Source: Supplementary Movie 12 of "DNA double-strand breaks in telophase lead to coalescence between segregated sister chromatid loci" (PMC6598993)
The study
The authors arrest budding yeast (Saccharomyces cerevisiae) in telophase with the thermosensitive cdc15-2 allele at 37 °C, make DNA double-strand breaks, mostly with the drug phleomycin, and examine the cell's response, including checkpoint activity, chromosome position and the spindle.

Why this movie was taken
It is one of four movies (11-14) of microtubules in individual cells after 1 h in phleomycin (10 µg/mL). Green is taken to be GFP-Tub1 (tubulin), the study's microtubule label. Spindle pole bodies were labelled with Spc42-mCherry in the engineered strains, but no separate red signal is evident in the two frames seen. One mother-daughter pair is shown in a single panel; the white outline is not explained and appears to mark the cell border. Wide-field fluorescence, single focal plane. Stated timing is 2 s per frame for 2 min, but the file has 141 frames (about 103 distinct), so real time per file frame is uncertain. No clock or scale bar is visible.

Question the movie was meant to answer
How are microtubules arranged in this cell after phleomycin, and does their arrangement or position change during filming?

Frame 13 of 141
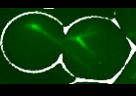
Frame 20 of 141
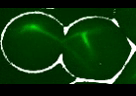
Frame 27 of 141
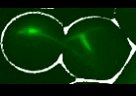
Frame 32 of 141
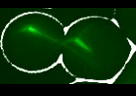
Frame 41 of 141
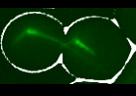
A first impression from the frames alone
The near-neck pole's heaviest bundle points away from its partner: this half-spindle may be turned backwards. Seen: from about frame 13 to 53 the brightest and thickest microtubule arm of this pole runs into its own body. The arm directed at the neck is thin and faint, most clearly in frames 17-32. Established: in late anaphase the spindle-side bundle normally faces the neck, and yeast astral arrays are usually one or a few dim microtubules. Inference: the pole may have rotated in the nuclear envelope, so its detached interpolar bundle points inward and the thin neckward arm is astral. The notes call the stout arm astral without testing this. Alternatives are a thick astral bundle, or overlap of nuclear and astral microtubules in projection.

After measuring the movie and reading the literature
Yeast pole's thickest fibres point away from partner
In one dividing yeast cell with broken DNA, the spindle pole beside the bud neck has its thickest microtubule arm running back into its own half and only a thin arm toward its partner, but the movie cannot show whether the pole has turned round or has simply grown thick fibres outside the nucleus.

The tests that would decide this cannot be run on these files: no nuclear, pole-face or kinetochore marker is present, one plane was filmed, and brightness is in display units. What can be judged is the arrangement of the arms.

In one cell, Movie 12, the near-neck pole's thickest arm is brighter than its neckward arm in 18 of 18 distinct exposures between frames 13 and 53, median 3.4-fold at 8 px, far above an empty-cytoplasm null. The arm is sideways in frames 17-25 and backward from 29. My script placed the pole at the neck-side end of the bright ridge, which builds in part of the ratio; the visible meeting of three arms there in about frames 13-34 is the independent support. The observation stands with those limits.

By eye a similar arrangement occurs in 2 of 3 other phleomycin cells, Movies 13 and 14. Movie 14 is the best case for reversal: a rod in its own body, and one thin arm crossing the neck and sweeping the partner body, as pivoting astral microtubules do. Its 63 of 63 count does not test polarity, because of how the rod end was chosen.

Several results go against reversal. In Movie 11 the poles are joined by a stable spindle, yet the near-neck pole's brightest outward arm equals or exceeds its spindle arm in 38 of 72 exposures, so a heavy outward arm does not require turning. In Movie 13 the away-arm shortens as the partner's bundle attaches. In Movie 12 the neckward arm is about as bright as the distal partner bundle, and the stout arm's profile differs in shape from that bundle.

One published panel points the other way. In Fig. 5c, one cell with poles and centromeres labelled, the SPBs are closer together than the centromeres at 6 of 10 times, 3 of them by at least 0.6 um; 4 of 10 show the usual order. The authors say SPBs often head centromeres, but Fig. 8 keeps kinetochore fibres facing the partner.

I therefore give strengthened astral fibres 40%, a reversed half-spindle 35%, a projected mixture 20%, and focus or pole misplacement 5%. Seen: arm geometry and relative brightness. Untested: nuclear identity, rotation, pulling, and any link to DNA damage, since no mock microtubule movie exists. The source already reports star-like arrays and misaligned nuclear microtubules and seems to show this cell in Fig. 5a. What remains new is narrow: one pole's heaviest arm is not its neck-directed arm.

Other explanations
1. Reversed half-spindle, about 35%. For: stout-arm brightness is nearer the partner's neck-directed bundle than its outward arm; in Movie 14 the rods have similar median lengths (14.2 and 12.0 px), the far one pointing inward, the near-neck one backward, with a thin arm sweeping the partner body, as astral arms pivot; Fig. 5c, one cell of another strain, has SPBs closer together than centromeres at 6 of 10 times. Against: only 3 of those 6 differ by 0.6 um or more, the rest by 0.1-0.3 um, and 4 of 10 go the other way; the stout arm keeps its brightness to 9-12 px while the partner's bundle decays, so the profiles are not the same shape; the two Movie 14 rods differ 2.2-fold in intensity; Movies 11 and 13 as above; frames 17-25 are sideways.
2. Mixture of nuclear and astral fibres in projection, about 20%. For: single plane, steep outer taper, thin tail beyond a bright base in frames 100-110. Against: one straight arm over 18 exposures.
3. Focus difference or misplaced pole, about 5%. If the pole sat at the inner end of the rod, the rod would point neckward; this is unlikely in Movie 12, where three arms meet at the neck-side end, but is not excluded in Movie 14.

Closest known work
Nearest: PMC6598993 (source, opened). Same: star-like arrays, misaligned nuclear microtubules, SPBs ahead of centromeres. Left as new: only the measurement that one pole's heaviest arm is not the neck-directed one, and the untested idea that a half-spindle has turned.
PMC3983083 (opened, passages): astral microtubules pivot about the pole; undamaged dividing cells.
PMC4086815 (opened, passages): centromeres lie near poles in late anaphase; does not address reversal in the passages read.
PMC5595808 (not opened, abstract): more astral microtubules at both poles in a gamma-tubulin mutant.
PMC12604858, PMC11253511 (opened, word search): later late-mitosis damage papers, no microtubule result found.

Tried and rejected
Movie 11 pole finding in a check was cropped wrongly; discarded and repeated in a check, where the away value is the best of several directions and so biased upward. Movie 13 automated polarity flips. The 63 of 63 count in Movie 14 and part of the Movie 12 ratio follow from how the pole end was chosen, and are not used as tests of polarity. The still tip could mean anchoring, growth or a threshold effect. Microtubule counting from brightness was not attempted: display values, one plane, no calibration. Searches found no report of reversed half-spindles after telophase breaks, but cover only open titles and abstracts.

